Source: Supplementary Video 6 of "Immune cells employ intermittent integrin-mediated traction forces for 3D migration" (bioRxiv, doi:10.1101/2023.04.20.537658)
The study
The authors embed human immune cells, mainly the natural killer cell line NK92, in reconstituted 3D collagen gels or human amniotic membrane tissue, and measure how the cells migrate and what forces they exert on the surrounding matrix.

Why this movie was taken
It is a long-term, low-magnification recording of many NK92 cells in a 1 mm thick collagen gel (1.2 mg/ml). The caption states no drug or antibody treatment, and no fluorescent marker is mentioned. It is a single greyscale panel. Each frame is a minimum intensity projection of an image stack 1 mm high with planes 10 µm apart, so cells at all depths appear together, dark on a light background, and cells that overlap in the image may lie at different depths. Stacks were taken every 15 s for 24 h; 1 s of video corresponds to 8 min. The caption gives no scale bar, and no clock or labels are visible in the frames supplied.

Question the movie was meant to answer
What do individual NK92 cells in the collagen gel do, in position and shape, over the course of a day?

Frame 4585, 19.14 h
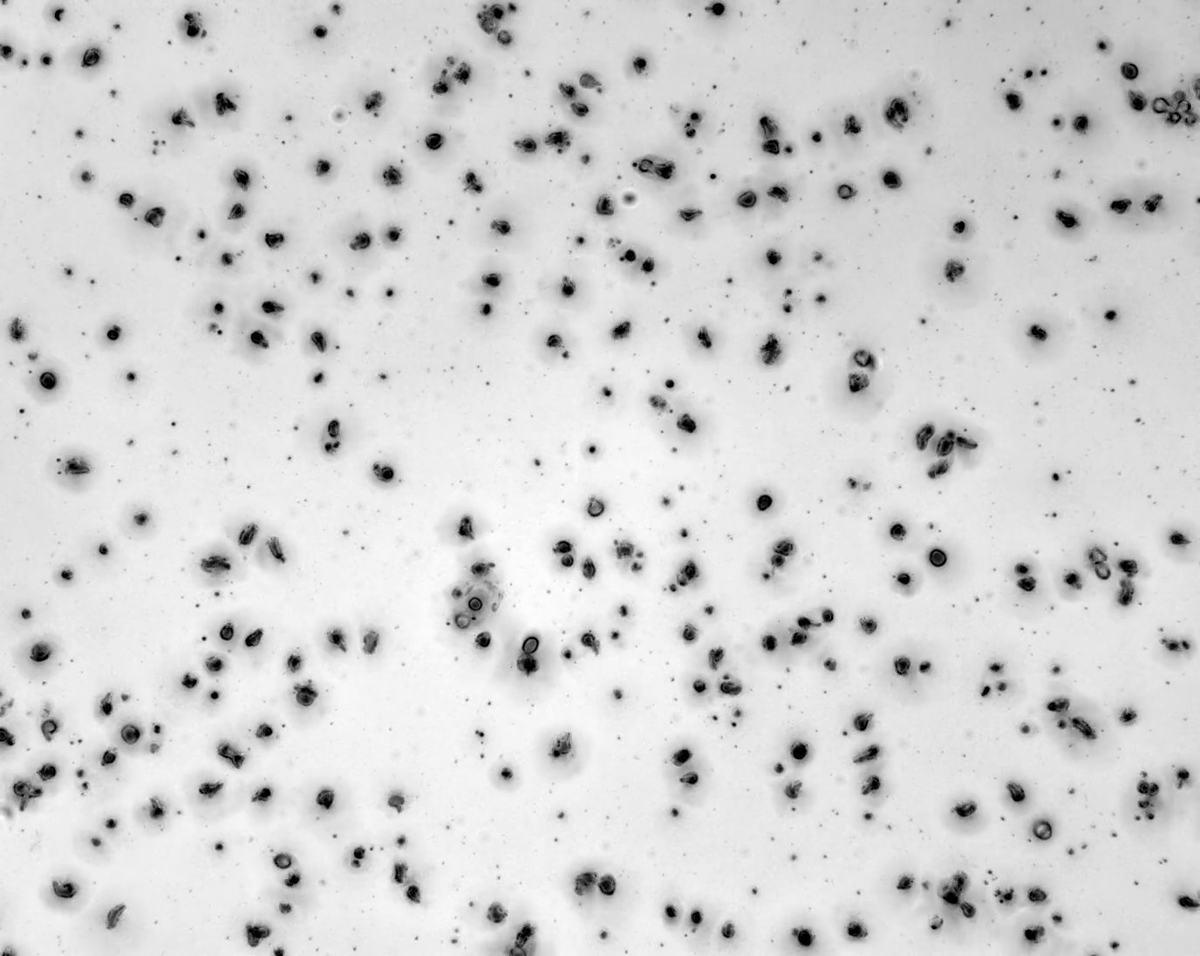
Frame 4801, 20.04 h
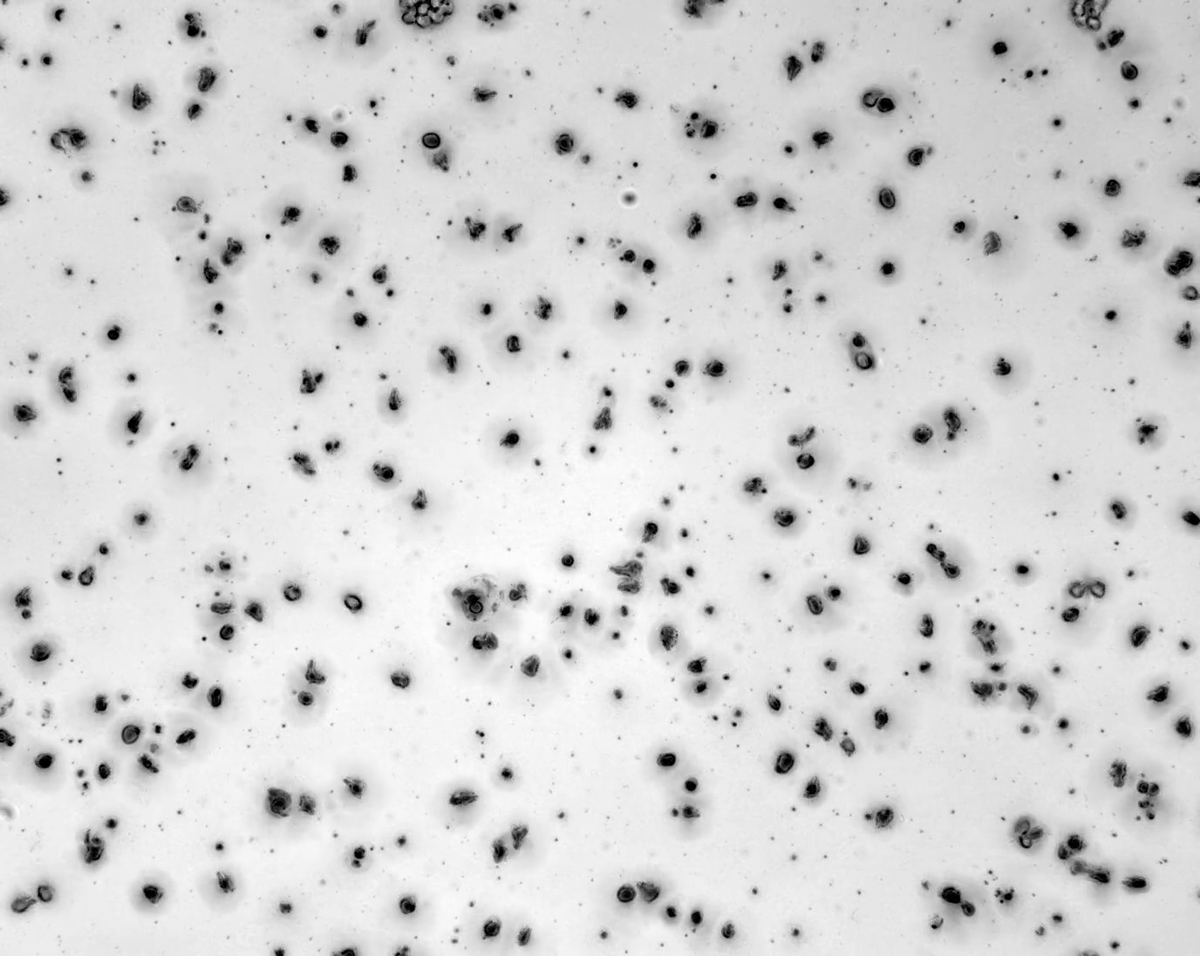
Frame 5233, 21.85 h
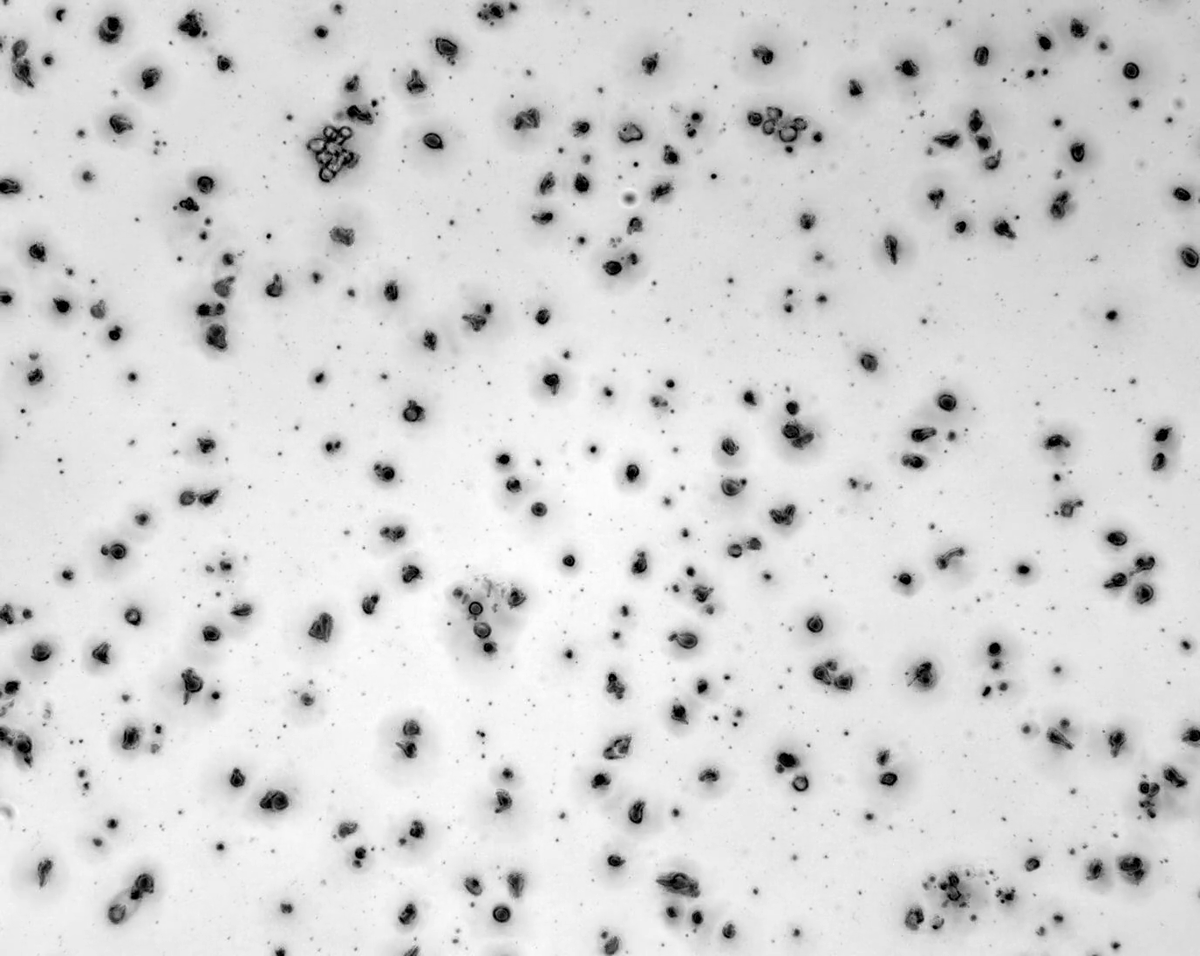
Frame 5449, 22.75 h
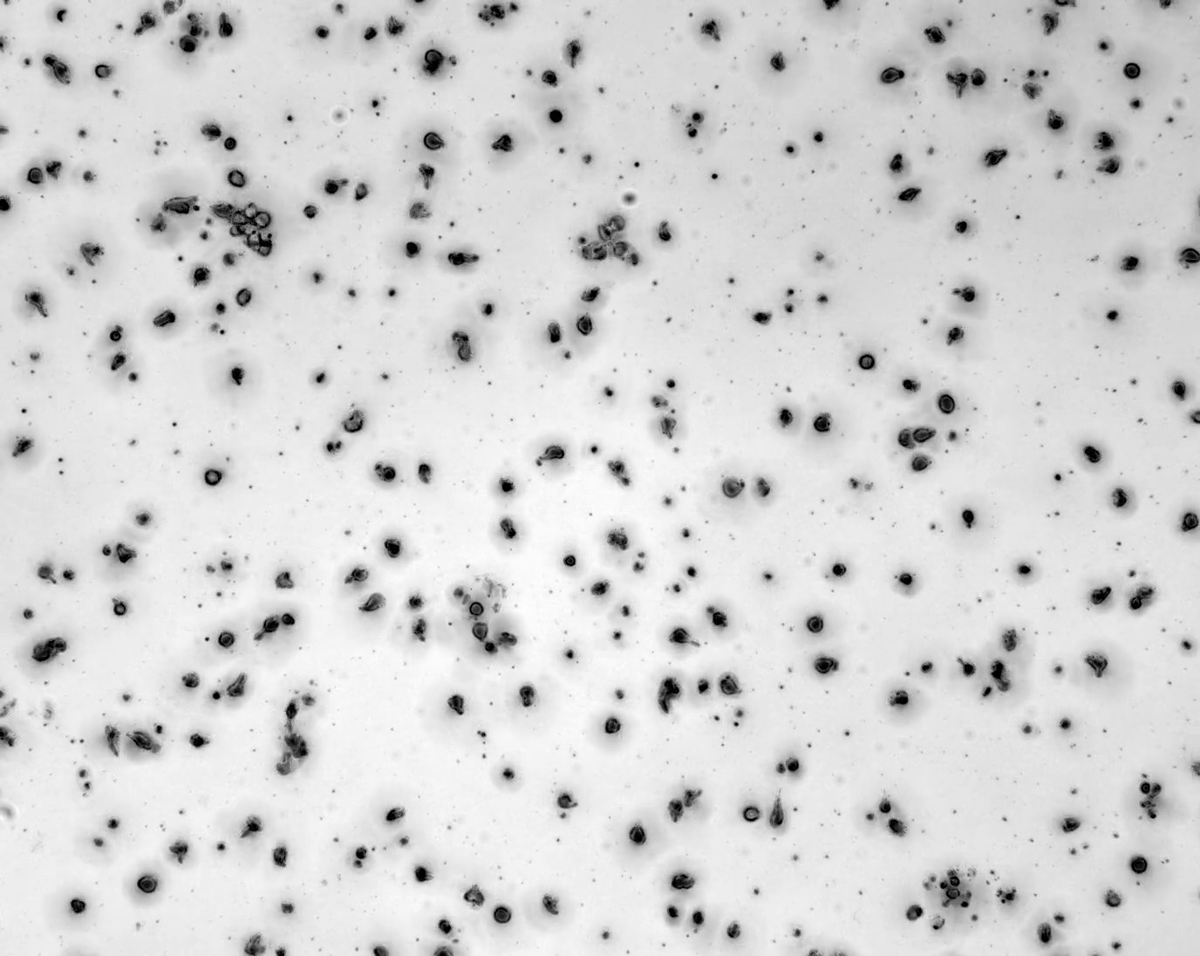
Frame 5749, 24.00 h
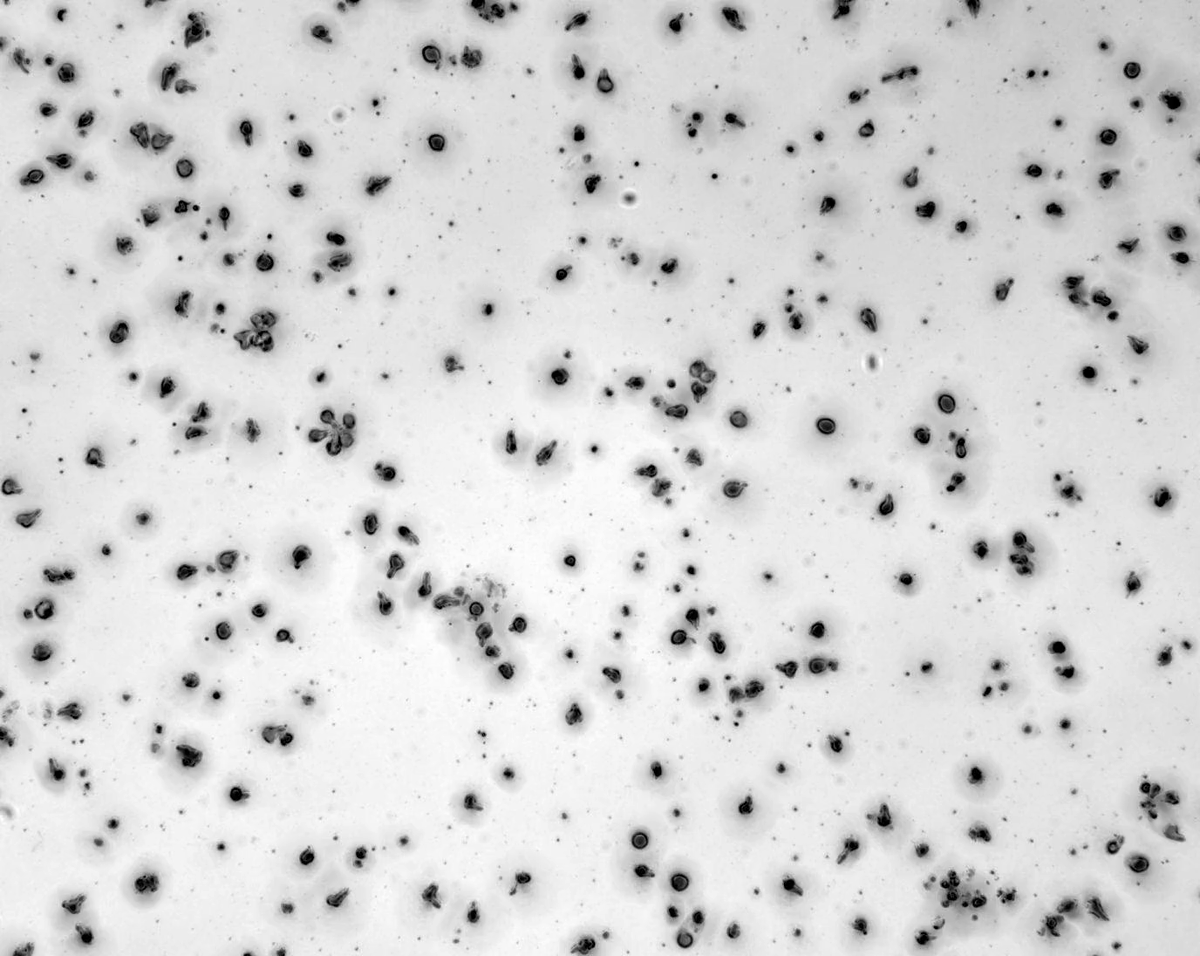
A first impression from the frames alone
Two cohesive NK92 groups converge over about four hours. Seen: the larger group and the smaller rosette are far apart along the top edge at 20.04 h. They are closer at 21.26, 21.85, 22.63 and 23.31 h, and only a few cell widths apart at 24.00 h, when the gap is roughly a fifth of its starting value. There is at most a brief pause near 22.7 h. The rosette covers most of the distance, leftward and downward, and the larger group turns back toward it at the end. The notes treat the two groups separately. Inference: groups may attract one another through secreted cues or matrix tension, or surface flow or a low point may collect them. With only one pair of groups, chance is a real alternative.

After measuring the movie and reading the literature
Two crawling immune-cell rosettes pass, perhaps by chance
Two small clumps of natural killer cells, each crawling as a unit, came close to one another over about three hours and began to part again without merging, mainly because one of them travelled in a nearly straight line; one such pass cannot show that they attract each other.

What could not be tested comes first: depth is lost in the projection, no cue was blocked, and only two pairs of groups were followed. The one direct test of steering was flat and weak.

Late in this day-long recording, two rosettes of pale-centred NK92 cells crawl through the upper left of the field, each holding together while passing debris that does not move. The first reader saw them converge over four hours. The pixels support a narrower account.

The smaller rosette, B, leaves through the top edge at about frame 4851; one with fewer cells enters 40 minutes later, about 60 px to the left. It is probably the same, but only the last three hours are continuous. The gap falls from 650 px to 110 px, then is 124 px at the end. The groups never touch and finally slide past each other.

Up to frame 5581 B closed 618 px, while the larger group, A, opened 196 px by going away. Both closed only for the 30 minutes after frame 5591. B was a straight runner (step-to-step cosine 0.89), and 18% of arbitrary places in the field would look as strongly targeted as A. Turns were toward the partner in 19 of 34 steps for A and B, and in 30 of 56 over both pairs, near the half expected by chance. The second pair, at 10.5-12.5 h, moved apart from 210 to 335 px.

Against this reading, a simple random walk gives so close a pass in only 1.1-1.3% of runs, or 3.5% when both stay in view (17% when B's own track is rotated and stays in view). These figures ignore that the pair was picked because it converged. Simulated attraction makes the pass commoner, and the turn test would detect moderate attraction only about half the time. So attraction is not excluded.

Flow or a low point is unlikely: drift is under 2 px, singles have little mean drift (though those near A move slightly the same way), and an earlier rosette went 540 px up the field.

The source paper uses this video for single cells that stall and resume. Searches found no mention of groups, and the seven figures opened plot single-cell measures. The nearest work, PMC8298713, warns that encounters may arise by chance, and found weak attraction between single NK cells of one donor. Motile lymphocyte clusters are known in B cells.

Verdict: a real near-pass in one pair of two, most likely chance.

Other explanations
1. Attraction through secreted cues (about 15%). For: the random-walk rarity above; late mutual approach; NK-NK attraction for one of two donors in PMC8298713. Against: A retreats for over 2 h; turns 30 of 56; the gap reopens; the second pair diverged. Cause untested: no cue was measured or blocked.
2. Matrix tension or contact guidance (about 5%). For: NK92 cells pull on collagen (source paper). Against: debris between the groups shows no visible displacement, by eye only. Fibres are not visible, so this is untested.
3. Surface flow or a low point (about 3%). Against: debris static; singles 45-150 px away move (-0.6, +1.7) px per 2.5 min near A, which does point the same way as A's (-1.6, +4.1), and (-0.6, -0.5) near B, opposite in y to B's (-9.4, +5.7); an earlier rosette C went 540 px up the field over 8.4-12.5 h. Singles may lie at other depths, so flow at one level is not wholly excluded.
4. Common guidance to a third place, or swapped identity of B (about 7%). For: B unseen for 40 min; its best target is a fixed place. Against: followed continuously after re-entry.

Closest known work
Nearest: PMC8298713 (opened, keyword passages), Detecting long-range interactions between migrating cells. Same: NK cells in 1.2 mg/ml collagen, same question, and the warning that an encounter does not show chemotaxis; weak NK-NK attraction for one of two donors. Differs: single expanded primary cells, many pairs, 30 min. Left as new: only that the moving units here are NK92 groups, in one untested pass.
PMC5895587 (opened, keyword passages): B lymphocytes form clusters with collective coordination, fusing and splitting. Differs: B cells on coated surfaces at high density.
PMC7669268 (opened, keyword passages): cytotoxic T cells swarm by CCL3/CCL4 in collagen. Differs: needs cognate target, single T cells.
PMC7568558, PMC6650390: abstracts only; single NK cell migration in collagen.

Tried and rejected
Automatic tracker lost both groups, replaced by waypoints. Pale-centre detector noisy near static debris, used only to find rosettes. Drift, spliced frames, flow tested. Rotation, random-walk and decoy nulls. Turn test with simulated attraction as positive control: flat, low power. Tests that could not be run: group depth (lost in the projection), many pairs, flow beads, receptor block, other long recordings. Literature searches for NK92 motile clusters found none, in open papers only.

